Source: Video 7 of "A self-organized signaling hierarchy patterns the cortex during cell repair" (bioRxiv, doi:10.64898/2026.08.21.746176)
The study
The authors use a laser to wound single Xenopus laevis oocytes, film the cell cortex during repair, and measure where Rho GTPases and proteins downstream of Cdc42 are found around the wound, with and without manipulations of Rho and Cdc42 signalling.

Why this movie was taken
By its label it is the control for a test of the Rho GAP p190RhoGAP. A companion movie with the same layout and timing shows cells expressing a mutant p190; the frames carry no treatment label, so the control identity rests on the file label. Left: fluorescence, with active Rho (Rho-T, probe dTom-rGBD) in cyan and active Cdc42 (Cdc42-T, probe eGFP-wGBD) in red. Right: spatially averaged, normalised intensity of each signal against distance from the wound centre (0 on the x-axis, in microns). Each frame is an average projection of six planes 1 µm apart, 10.3 s apart; printed clock 0.0 to 144.2 s. The length of the scale bar is not stated for the movie.

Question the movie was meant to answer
Where and when do active Rho and active Cdc42 appear around a wound, and how are their distributions positioned relative to each other over time?

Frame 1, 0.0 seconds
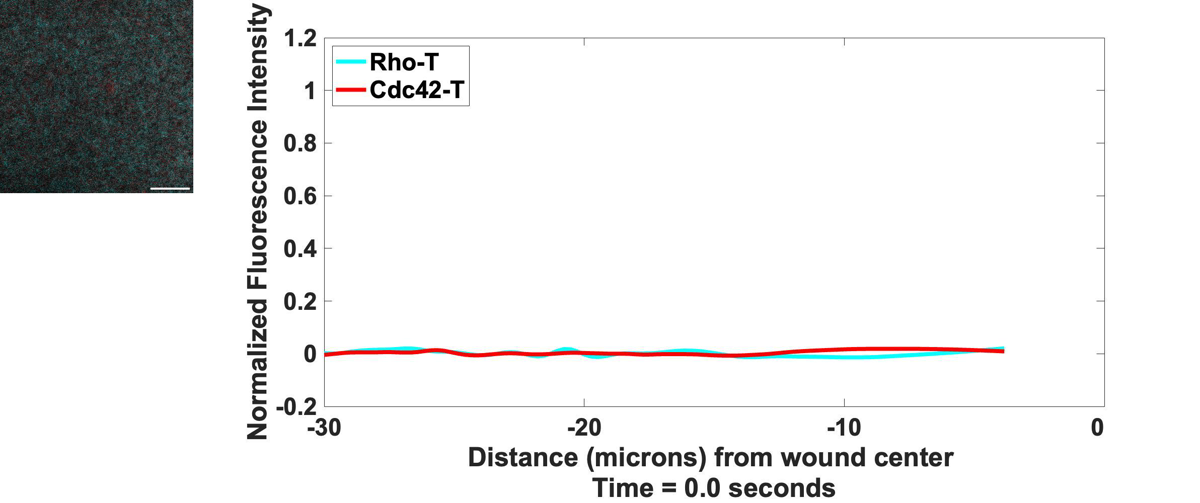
The Xenopus oocyte is a giant single cell that must reseal a hole in its surface quickly. In earlier work on these oocytes, calcium entering through a wound triggers membrane patching, and Rho and Cdc42 then become active in concentric zones, Rho inside Cdc42 (PMC6223217). Active Rho drives myosin-2 contraction and active Cdc42 drives actin assembly, so together they build an actomyosin ring that closes over the hole. GEFs load these GTPases with GTP and GAPs such as p190RhoGAP switch them off, and this balance is thought to keep the zones sharp and separate. The rGBD and wGBD probes bind only the GTP-bound forms, so local brightening reports activation. As the control, this cell should show the normal pattern for comparison with mutant p190.

At 0 s the cortex is at rest, or too newly wounded to have responded: both probes are dim and speckled, with no ring or hole, and both averaged profiles lie near zero from 30 to about 4 µm from the centre. Zero here is probably the resting signal taken as baseline, a mix of unbound probe and basal activity, rather than absence of active GTPase. A faint Cdc42-T smudge near mid-field sits at the same place in the companion mutant cell before its wound, so it probably comes from the optics and not from this cortex.

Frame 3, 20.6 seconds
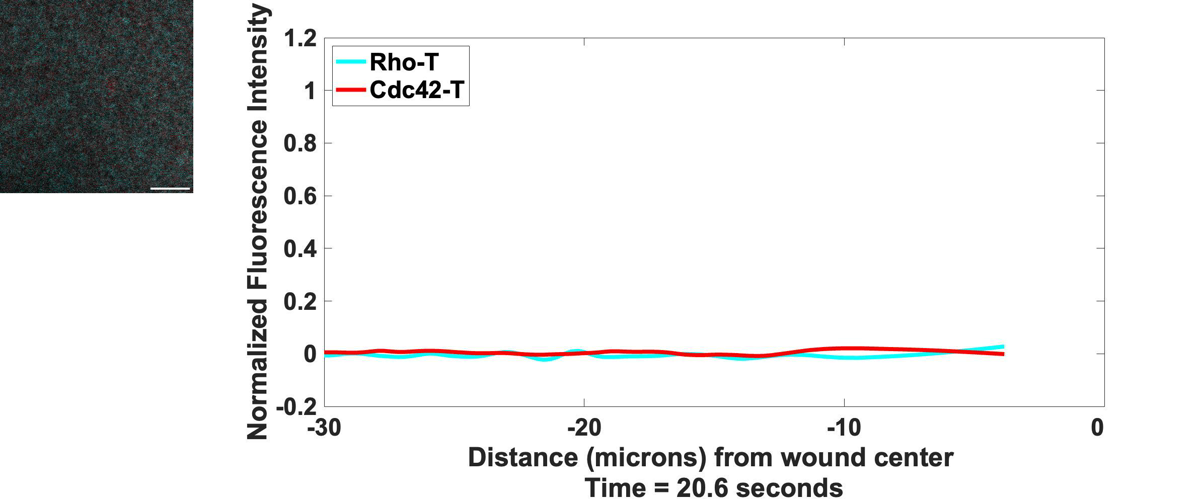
The oocyte cortex stays quiet through the first 20 s, with neither GTPase switched on in a zone. Rho-T and Cdc42-T remain dim and speckled, there is no ring or dark hole, and both profiles still wander within a few hundredths of zero, so GEF and GAP activity probably remain balanced at a low resting level.

The Cdc42-T profile keeps a shallow rise of about 0.02 roughly 6 to 12 µm from the centre, at about the distance of the fixed mid-field smudge. The companion mutant cell has a rise of the same size at the same distance, so this is probably a property of the imaging and not the start of a Cdc42 zone.

In earlier oocyte work the zones take tens of seconds to appear after wounding, so these frames fit either an unwounded cortex or the lag before activation. They supply the baseline for later zones.

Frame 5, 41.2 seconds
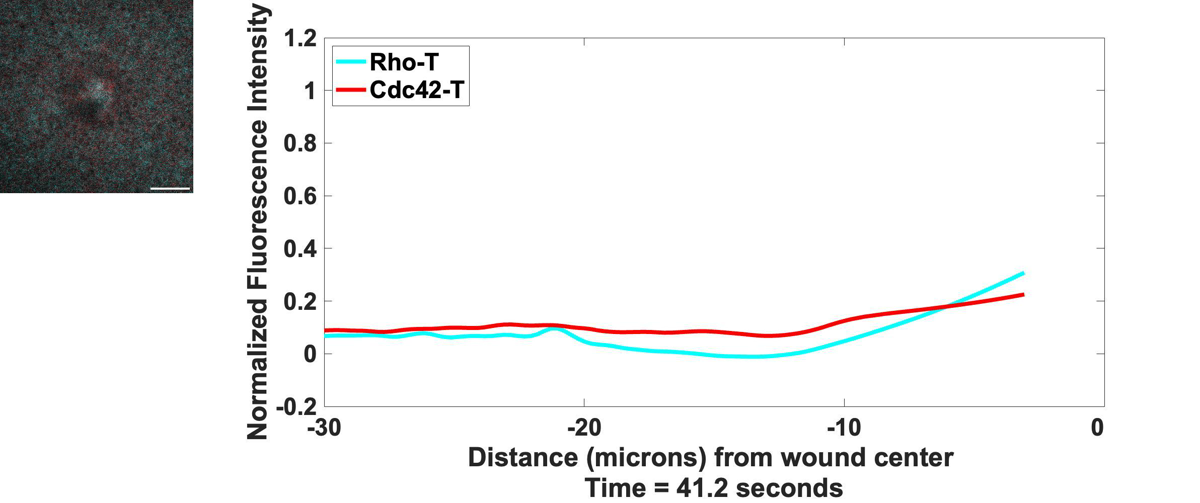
The oocyte has now been wounded, and its cortex is beginning to respond without yet forming zones. Between 20.6 and 30.9 s a dark spot appeared beside a patch bright in both probes, so the earlier frames were most likely pre-wound baseline, not the lag after injury. The dark spot is probably torn or displaced cortex.

By 41.2 s, Rho-T reaches about 0.3 and Cdc42-T about 0.22 some 3 µm from the centre. Because the probes overlap in one lopsided patch that appeared so abruptly, the signal may be partly plugging membrane, cytoplasm or laser-damaged material, not only GTPase activation.

Farther out, both probes brighten by about a fifth over the whole field between 30.9 and 41.2 s, lifting Cdc42-T to about 0.1 and Rho-T to about 0.07 beyond 20 µm. A broad rise also follows wounding in other cells of the study, so it may be a weak cortex-wide response, although a focus shift as the surface deforms could contribute. Rho-T stays near zero at 12–17 µm. With no Cdc42 zone there to exclude it, this shortfall more likely marks cortex disturbed by the wound than separation of the two GTPases.

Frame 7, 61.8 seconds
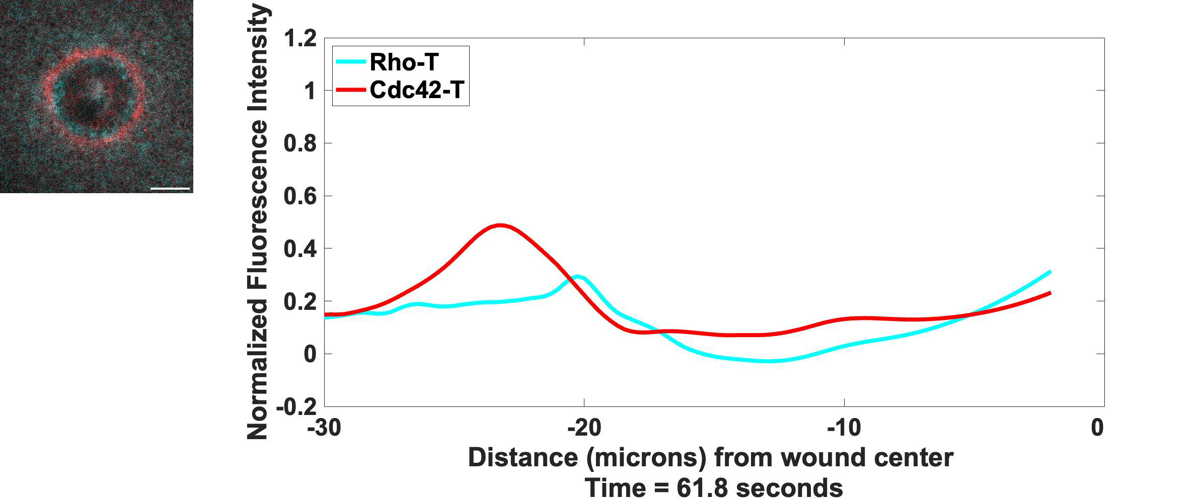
The oocyte now switches on both GTPases in concentric zones around the wound, Cdc42 first. The Cdc42-T zone is already a faint ring about 23 µm from the centre at 51.5 s, roughly 20–30 s after injury, and strengthens from about 0.27 to 0.49 in the next 10 s without its peak moving, which suggests local activation outpacing GAP activity more than inward transport. Rho-T has no clear ring at 51.5 s. By 61.8 s it forms a weaker, narrower band just inside, reaching about 0.3 at 20 µm, where Cdc42-T is already falling. The zones still overlap, and Rho-T stays near 0.2 beneath the Cdc42 peak, so separation is incomplete. In earlier oocyte work, Abr in the Rho zone inactivates Cdc42 (PMC6223217); similar crosstalk may be sharpening this border.

The stretch 12–17 µm from the centre, where Rho-T stays near zero, now lies inside both zones, as expected of disrupted or patched wound interior. The central patch has not strengthened with the zones, favouring plug or damaged material over zonal activation. Closure is not yet evident.

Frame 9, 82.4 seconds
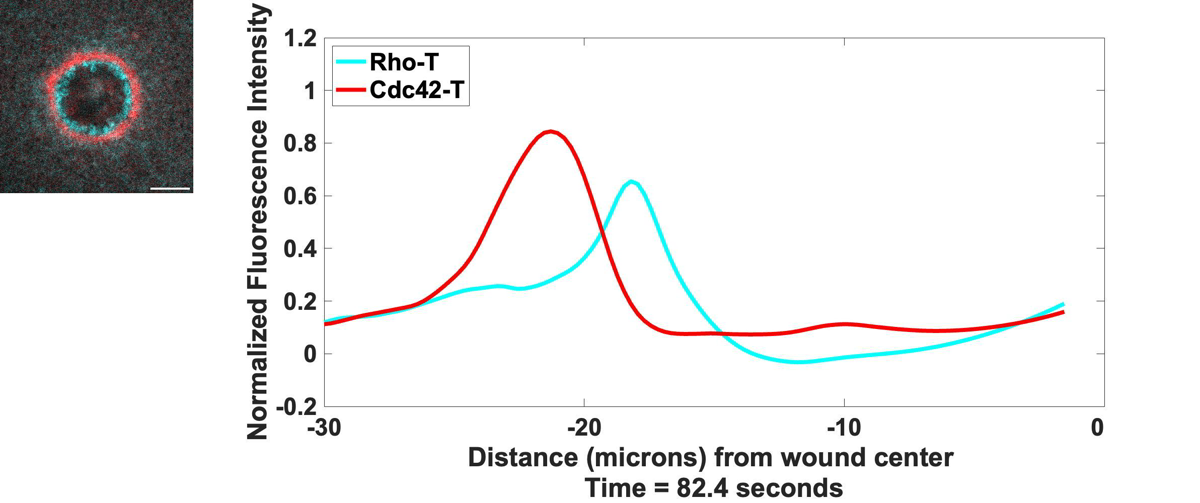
The oocyte now strengthens both GTPase zones while they begin to close. Over about 20 s, Rho-T more than doubles to roughly 0.65 and Cdc42-T climbs from 0.49 to 0.84, so activation still outpaces inactivation. Both peaks move inward by about 2 µm, Rho to 18 µm and Cdc42 to 21 µm, at roughly 0.1 µm/s. They stay about 3 µm apart, suggesting that their movements are coordinated.

Cortical contraction may carry the zones inward, but activation at the front with inactivation behind would look the same. Earlier oocyte work found such a "signal treadmill" for both GTPases (PMC6223217); here, Cdc42-T falls at 25 µm as it rises nearer the wound.

The border is sharpening: Cdc42-T at the Rho peak is lower than before, although Rho-T stays near 0.25–0.3 beneath the Cdc42 peak and on its outer flank. Rho-T is clumped around the rim, so its activation is locally uneven. The central patch fades as the zones grow, further evidence that it is not zonal activation.

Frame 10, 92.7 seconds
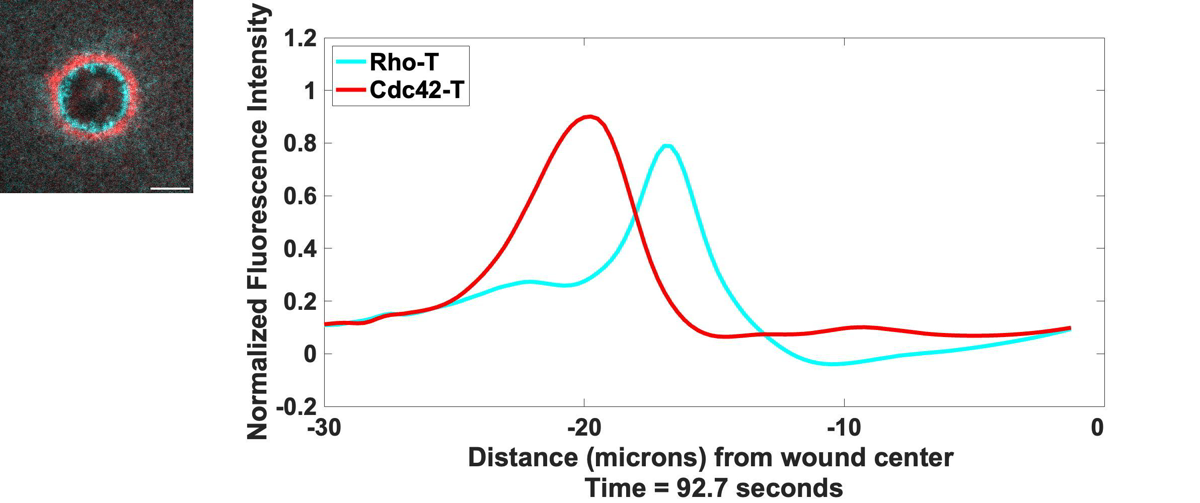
The oocyte is now closing its zones faster, and Cdc42 activation is levelling off while Rho still climbs. Both peaks move inward about 1.4 µm in 10 s, Rho-T to nearly 17 µm and Cdc42-T to 20 µm, still about 3 µm apart. Cdc42-T gains only 0.06, to 0.90, roughly what crowding the same active pool into a smaller ring would give. Rho-T rises from 0.65 to 0.79, and its signal summed around the inner ring also grows, by about a tenth, so net Rho activation probably continues. Its clumps also begin to merge into a more continuous rim, which should even out myosin-driven tension.

The Rho shoulder forms a low band near 22 µm on the outer flank of the Cdc42 zone, set off by a shallow dip just outside the Cdc42-T peak. The dip is no deeper than the wander of the resting profile, but it travels inward with the zones. A Rho GAP acting within the Cdc42 zone could produce it, possibly p190, though this control alone cannot show that. The central patch keeps fading.

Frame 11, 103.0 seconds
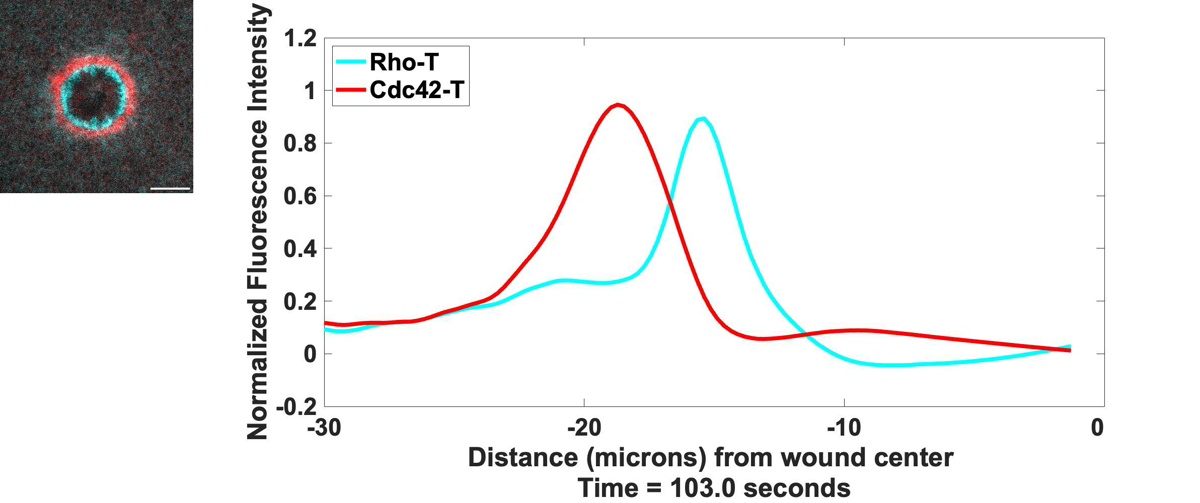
The oocyte keeps closing both zones at a little over 0.1 µm/s while active Rho concentrates into a slightly tighter inner ring. The Rho-T peak moves in about 1.4 µm to 15.5 µm and reaches 0.89. Its half-height width drops only from about 3.5 to 3.3 µm, and this narrowing together with crowding into a smaller ring accounts for the rise, so the total of active Rho is nearly level. Rho loss along the outer edge or compaction by contraction could both narrow it.

The Cdc42 zone keeps its width of about 5 µm, and its rise to 0.95 matches crowding, so Cdc42 activation and inactivation probably nearly balance. Its signal falls at 22 µm as the front advances, consistent with inactivation behind or inward transport.

The Rho dip has flattened almost to a plateau near 0.27, weakening it as evidence for a distinct GAP-made trough, although the steeper Rho edge still fits Rho inhibition there. The central patch has nearly gone.

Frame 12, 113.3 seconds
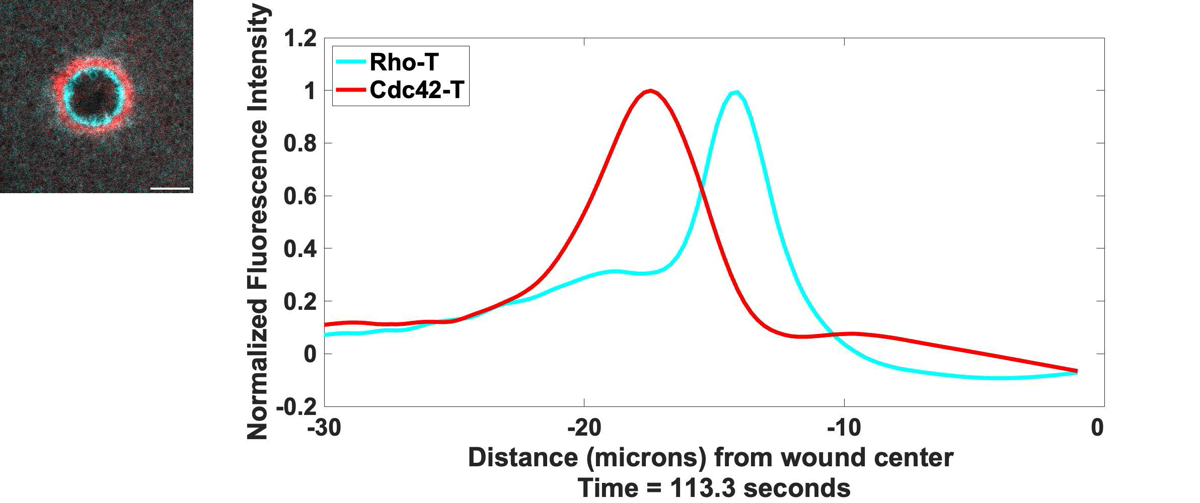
The oocyte keeps both GTPase zones closing together at about 0.12 µm/s, now nearly at constant form. The Rho-T peak moves from 15.4 to 14.2 µm and the Cdc42-T peak from about 18.7 to 17.4 µm, so the roughly 3 µm offset holds. Cdc42 activation and inactivation still look balanced, because its width stays near 5 µm and its rise to 1.0 is no more than crowding predicts. Rho focusing has paused at a little over 3 µm wide, and its gain to 1.0 only slightly exceeds crowding. Since both peaks reach 1.0, each is probably scaled to its own maximum, so heights do not compare amounts of active Rho and Cdc42.

Rho-T fills in to a smoother inner rim. Its plateau under the Cdc42 peak moves inward and rises to about 0.3, so Rho there is limited but not abolished. Both probes fall below resting level near the centre, consistent with the wound interior lacking normal cortex once the patch has gone.

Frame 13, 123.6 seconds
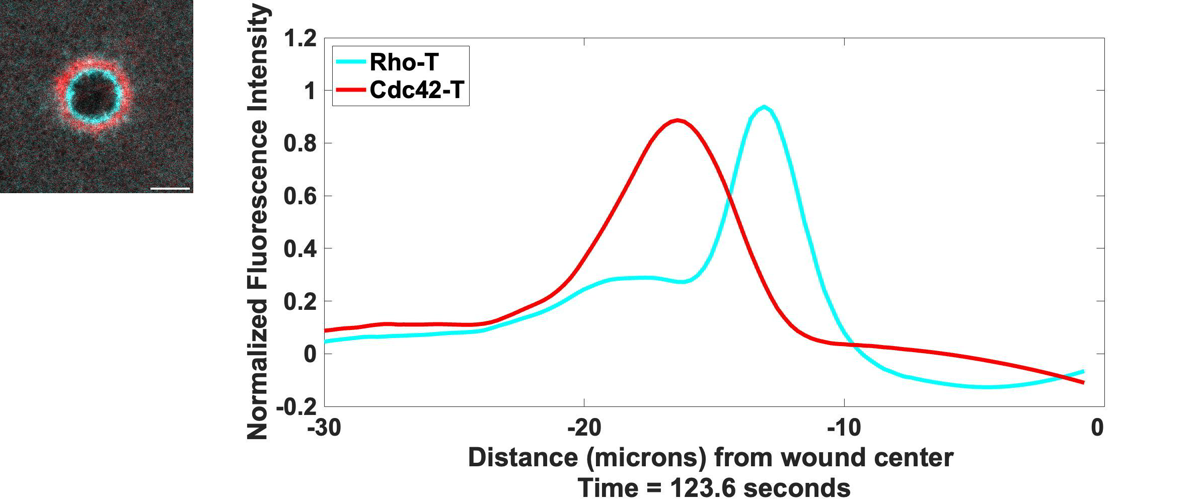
The oocyte keeps closing the wound at about 0.1 µm/s, but GTPase activity has stopped building. The Rho-T peak moves from 14.2 to 13.1 µm and the Cdc42-T peak from 17.4 to 16.4 µm, so the offset stays just over 3 µm. Crowding into smaller rings should have raised both peaks; instead Cdc42-T falls to 0.89 and Rho-T to 0.94. Cdc42-T loses more height partly because its zone broadens, from about 5.1 to 5.7 µm. Summed around the ring, each signal drops by about an eighth, so inactivation probably now exceeds activation for both alike. Cortex well away from the wound keeps its brightness in both probes, so bleaching is an unlikely cause, although this is one interval.

Cdc42-T drops from about 0.53 to 0.36 at 20 µm, behind the advancing zone, as inactivation at the rear or inward transport would produce. The Rho rim becomes smoother and rounder, consistent with evenly distributed contraction. The Rho dip now lies almost at the Cdc42 peak; it remains too shallow to identify a GAP zone.

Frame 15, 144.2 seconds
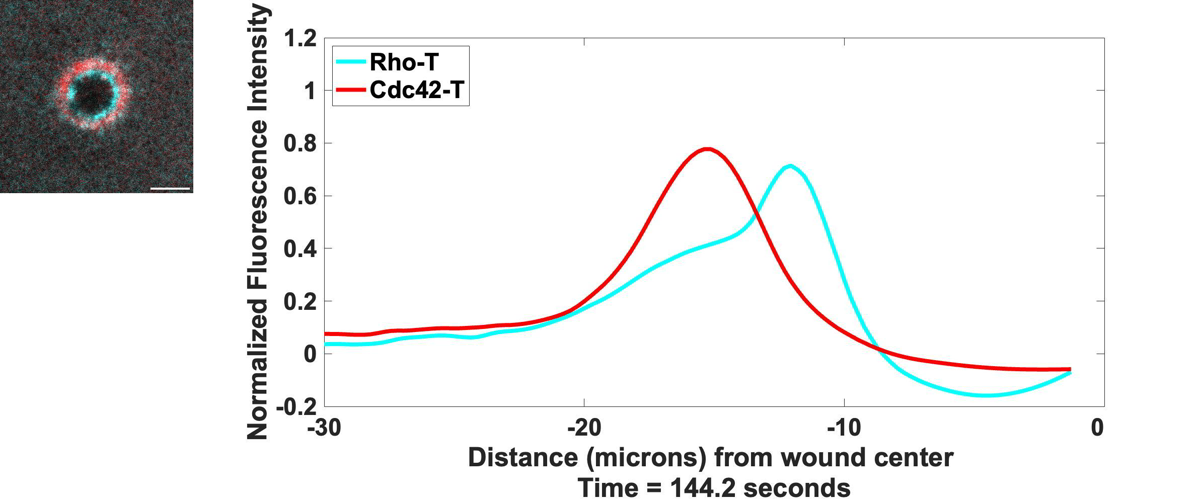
The oocyte is still closing its wound, but more slowly, and active Rho is becoming less confined to the inner ring. Rho-T moves from 13.1 to about 12 µm and Cdc42-T from 16.4 to about 15.2 µm, averaging 0.05 µm/s, half the earlier speed, with the slowest movement in the last 10 s. Their offset stays just over 3 µm.

Averaged Rho-T falls from 0.94 to 0.71 at its peak, mainly because about a third of the rim, most of it in one arc, loses much of its signal while the rest stays nearly as bright. Over the same time Rho-T rises from about 0.28 to 0.41 beneath the Cdc42 peak, along almost the whole circumference, too much for crowding, and the dip there disappears. Bleaching or defocus alone should not raise it. Cdc42-T falls to 0.78 without broadening or gaining at the Rho peak, so the mixing is one-sided. Rho inhibition in the Cdc42 zone is probably weaker, or active Rho is spreading outward.

The Rho rim is therefore patchy again, and uneven contraction could explain the slowing, although nothing here reports contraction. The wound remains open.

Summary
The Xenopus oocyte repairs its cortex by switching on Rho and Cdc42 in concentric zones. In earlier work these direct a closing ring of actin and myosin-2, neither of which is imaged here. The resting cortex showed no zones through 20.6 s, and damage appeared between 20.6 and 30.9 s. A central patch bright in both probes was probably plug or damaged material, because it faded as the zones grew.

Cdc42-T formed first, as a faint ring about 23 µm from the centre at 51.5 s; weaker Rho-T stood inside it by 61.8 s. Both strengthened and moved inward at about 0.1 µm/s, while Rho-T narrowed from nearly 4 to a little over 3 µm. Their summed signals levelled off from about 92.7 s. Both peaked in height at 113.3 s, then declined as inactivation probably overtook activation; the distant cortex did not dim, so bleaching is unlikely. By 144.2 s closure had slowed, Rho-T had risen within the Cdc42 zone and faded from part of its rim, and the wound remained open, with peaks at about 12 µm (Rho) and 15 µm (Cdc42). Contraction and signal treadmilling, the latter reported for both GTPases in these oocytes (PMC6223217), could both explain the inward movement.

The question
For this cell, the movie clearly answers where and when the zones form. Both are absent at 0–20.6 s and not yet formed at 41.2 s. Cdc42-T appears at 51.5 s, Rho-T is clear but weaker at 61.8 s, and both are distinct by 82.4 s. Active Rho always lies inside active Cdc42, with peaks about 3 µm apart from 61.8 to 144.2 s, as 92.7 and 113.3 s show best. Separation is partial: the flanks overlap, and low Rho-T persists within the Cdc42 zone, rising by 144.2 s. This movie alone does not show how the order is maintained. In the companion mutant p190 cell, Rho-T at the Cdc42 peak is about 0.9 of its own maximum from 72.1 s on, against about 0.3 here at 92.7–123.6 s, and the peaks lie mostly only 1–3 µm apart. In another cell, p190 itself gathers at or just inside the Cdc42 peak. Both fit p190 limiting Rho within the Cdc42 zone, but each is one cell. Final closure is not filmed, and normalisation prevents comparing amounts of the two GTPases.

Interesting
A low second pool of Rho-T lies in and behind the Cdc42 zone, near 0.27 at 92.7 s and 0.41 beneath the Cdc42 peak at 144.2 s. Rho inhibition there may be incomplete and weaken with time. I am fairly sure of the pool and less sure of the cause. Probe bleed-through may add to it but cannot explain a rise while Cdc42-T falls. Single-probe cells, swapped fluorophores and GAP perturbation would test it.

The 3 µm offset holds while the Rho radius shrinks from about 20 to 12 µm. Local crosstalk, rather than wound size, may set the spacing. I am confident of the measurement and moderately of this reading; varying wound size and GAP activity would test it.

The Rho rim goes from clumped to smooth, then fades along about a third of its length as closure slows. Uneven contraction might slow closure, but this is one cell and the link is tentative. Imaging myosin-2 and measuring rim speed locally, with and without mild myosin inhibition, would test it.

